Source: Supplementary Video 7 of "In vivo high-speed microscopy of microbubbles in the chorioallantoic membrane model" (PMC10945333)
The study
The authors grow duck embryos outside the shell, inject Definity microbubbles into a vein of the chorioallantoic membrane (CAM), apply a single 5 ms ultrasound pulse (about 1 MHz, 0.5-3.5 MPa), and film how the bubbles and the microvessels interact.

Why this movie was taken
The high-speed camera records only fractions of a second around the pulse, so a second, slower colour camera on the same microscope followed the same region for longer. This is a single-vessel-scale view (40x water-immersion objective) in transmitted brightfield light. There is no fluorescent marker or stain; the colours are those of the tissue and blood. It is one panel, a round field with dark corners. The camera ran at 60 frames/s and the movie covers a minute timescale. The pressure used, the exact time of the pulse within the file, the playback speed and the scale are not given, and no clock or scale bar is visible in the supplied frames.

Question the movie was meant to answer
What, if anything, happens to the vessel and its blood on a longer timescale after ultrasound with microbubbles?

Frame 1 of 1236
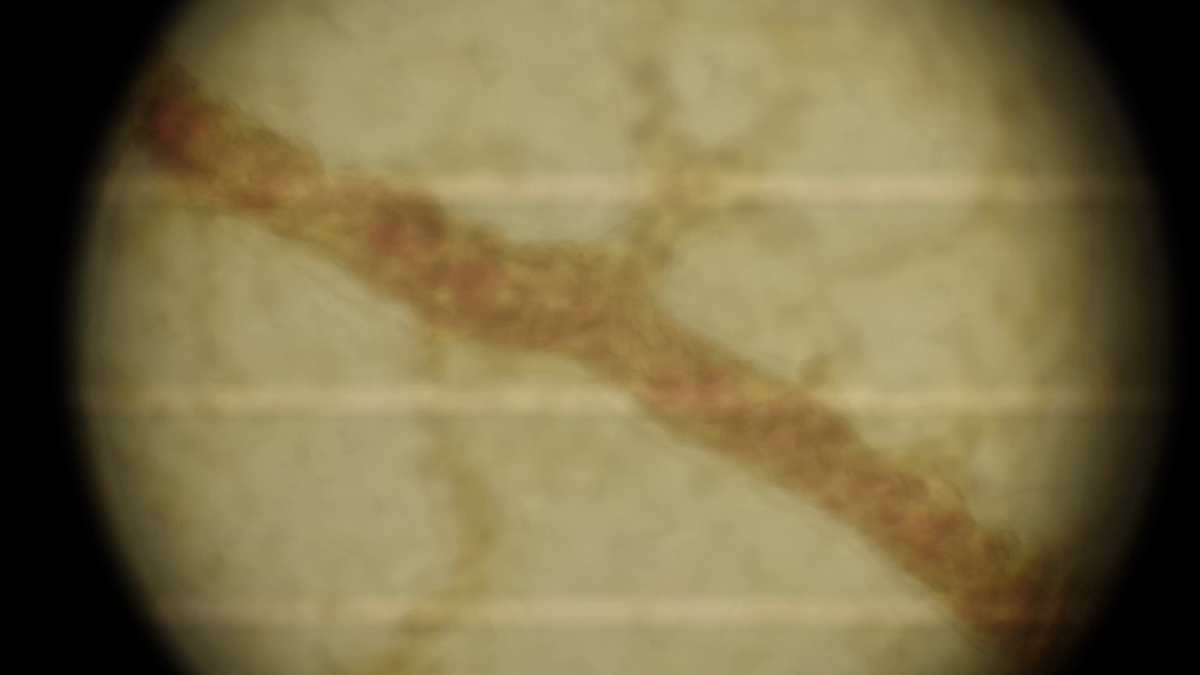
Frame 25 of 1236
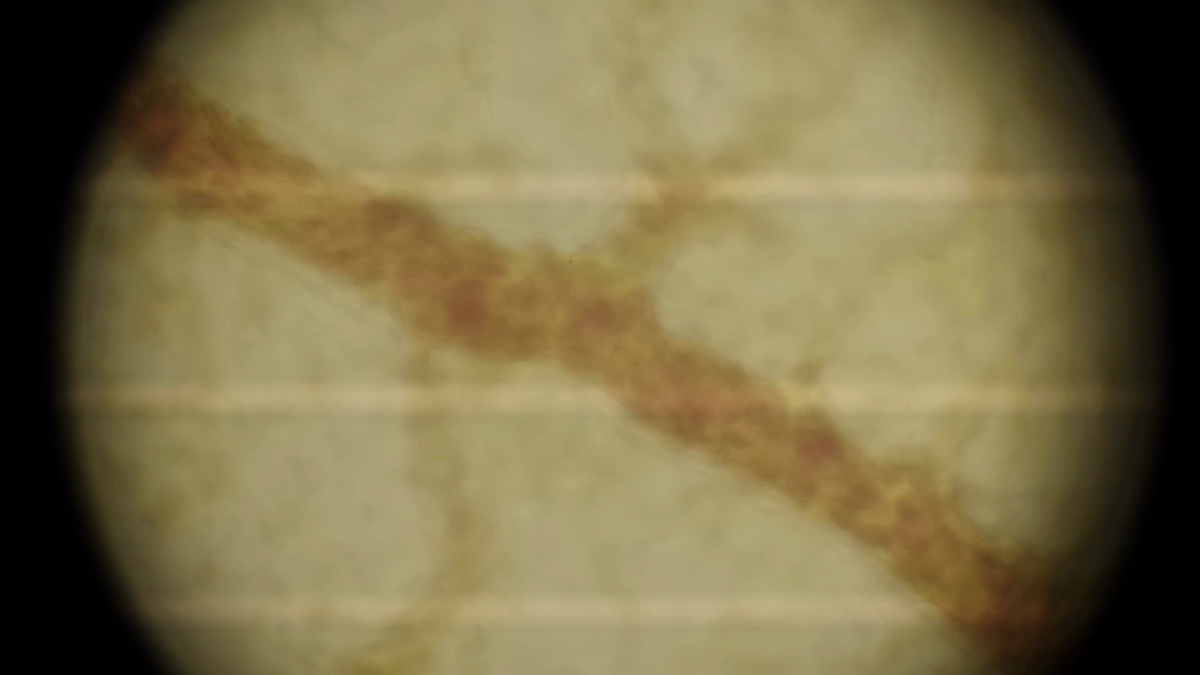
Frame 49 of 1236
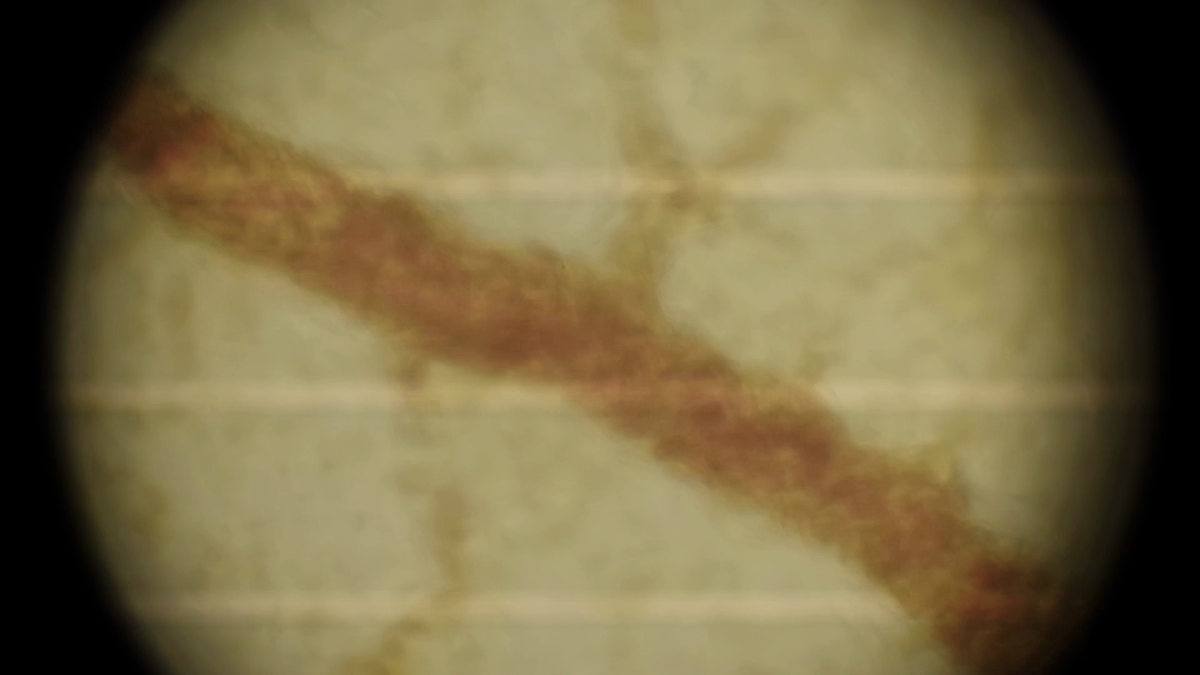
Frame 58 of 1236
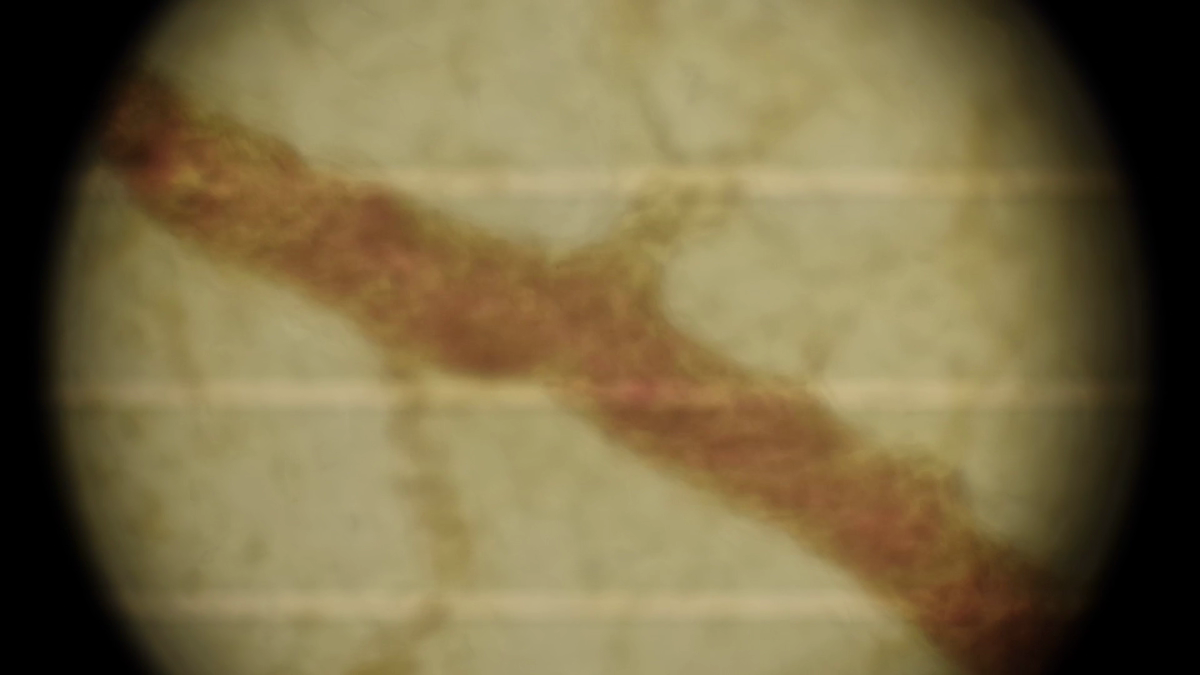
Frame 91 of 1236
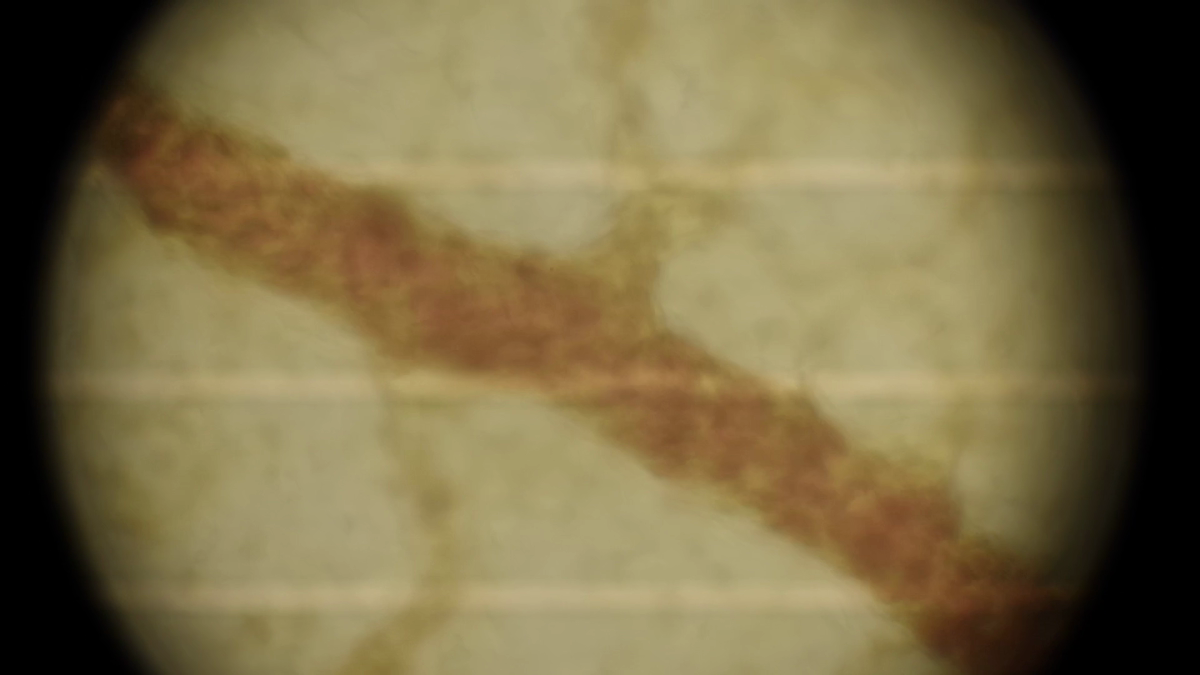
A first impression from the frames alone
The trunk distends abruptly before it constricts. Seen: within about three frames the red-cell column becomes about a third to a half wider and denser along its whole visible length, and it stays so while blood keeps moving. The constriction comes later. The authors' description stresses constriction and hemorrhage, so a leading distension is extra. Inference: downstream resistance may have risen suddenly, vessel tone may have been lost, or cells may have filled a plasma-rich margin without the wall moving. The illumination bands show no obvious jump between frames 36 and 49, which argues against a large cut in the film but does not exclude one.

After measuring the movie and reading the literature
Vessel widens suddenly before it slowly narrows
In this one filmed vessel the blood column widens by about a fifth between two neighbouring kept frames and narrows only later; the authors already report that all their vessels were dilated one second after the ultrasound pulse.

What could not be tested comes first. This file carries no trigger mark, no sham, ultrasound-alone or bubble-alone vessel was available, and two of the three frames around the onset are not in the decoded set. The cause of the widening is therefore inferred.

The widening itself is seen. Mean half-maximum width of the blood column goes from 86 px in frames 1-46 to 105 px in frame 49 and about 116 px in frames 58-70: +22% at once and +34% at peak, in 9 of 9 trunk sections. The 20 px jump is about five times the largest earlier frame-to-frame change. The first reader's 'third to a half' is high for the first three frames; a fixed threshold gives +51%, partly because the blood also darkens.

Sharpness and the edges of the round field do not change, which argues against refocus or a large cut. Background displacement is somewhat high at this step in 2 of 5 blocks, by a few pixels; this may be tissue movement, and a cut of a few frames is not excluded. The bright outer fringe moves outward with the column on the side away from the branch in 4 of 4 sections, judged by eye. This favours distension over mere filling of a plasma margin.

Two of five other movies step at their clock's zero. The Video 12 file widens from about 74 to 91 px and keeps it to 32 ms, but its wall line could not be tracked cleanly. In the Video 9 file, 102 to 118 px, displacement, focus and brightness change together. Against generality, the Video 10 file does not change in 15 ms, the 1 MPa vessel of Video 1 changes 2-3%, and Video 8 shows no step. So I put pulse-locking of the present step at 0.8. The speed suggests a passive start, but pressure, tone and wall damage were not separated. Later the trunk narrows to 67-73 px beside the branch while the bulge at the branch stays wide.

The finding is in the source paper: 'at 1 s after sonication onset, all the vessels were dilated', with constriction or dilation by a minute, plotted in Fig S6. Fig S7B(i) and the legend omit the early wide state of what appears to be this vessel. Early dilation is also reported in mouse tissue, PMC9800738. What is left is the time course in one vessel. The observation stands; its novelty is low.

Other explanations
Cells filling a plasma margin with a still wall: disfavoured in this movie because the outer fringe shifts with the column on one side (by eye); the far side is less clear and in Video 12 the wall was not resolved, and extra packing of cells adds darkening. As main cause 0.1.
Cut of a few frames: not excluded (2 of 5 background blocks and the band step are somewhat high); a large cut or refocus is unlikely given sharpness and field edges. As main cause 0.05.
Sudden downstream resistance or pressure rise: compatible with whole-length widening and with flow slow enough to follow from about frame 150; untested. 0.3 as contributor.
Loss of vessel tone: expected to be too slow for the onset (established knowledge); could maintain the width; untested. 0.2 as contributor.
Heartbeat pulsation: no comparable swing before or after and the width persists over 100 frames. 0.01.

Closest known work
Nearest: PMC10945333 (source, opened): same order, all vessels dilated at 1 s then constriction or dilation by a minute, plotted in Fig S6. Left as new: only the frame-by-frame time course in this single vessel.
PMC9800738 (opened at passages): mouse window chambers; vasodilation and vasoconstriction (>=10%) within 30 s of sonication; repeated pulses, fluorescence; no comparable sub-100 ms onset in the passages read.
PMC9232457 (opened at passages): chick CAM, continuous 3 MHz ultrasound without microbubbles; narrowing to 77% at 3 min; no leading dilation in the passages read.
PMC11798480 (opened at passages): microbubbles distend brain-slice microvessels during the pulse; local and microsecond scale, not whole-length or sustained.

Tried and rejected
Fixed-threshold width (+51%) not used as headline because it mixes darkening with widening. Flow speed across the step could not be measured with every third frame. Automatic wall-line picks in the Video 12 file were unstable above and moved only 2-3 px below, so that file supports column widening, not wall motion. Band phase too noisy to exclude a short cut. The Video 9 step is confounded by displacement, focus and brightness. A whole-movie brightness step at frames 526-529 is far from this event. First registration call failed on a library argument, redone in a check.

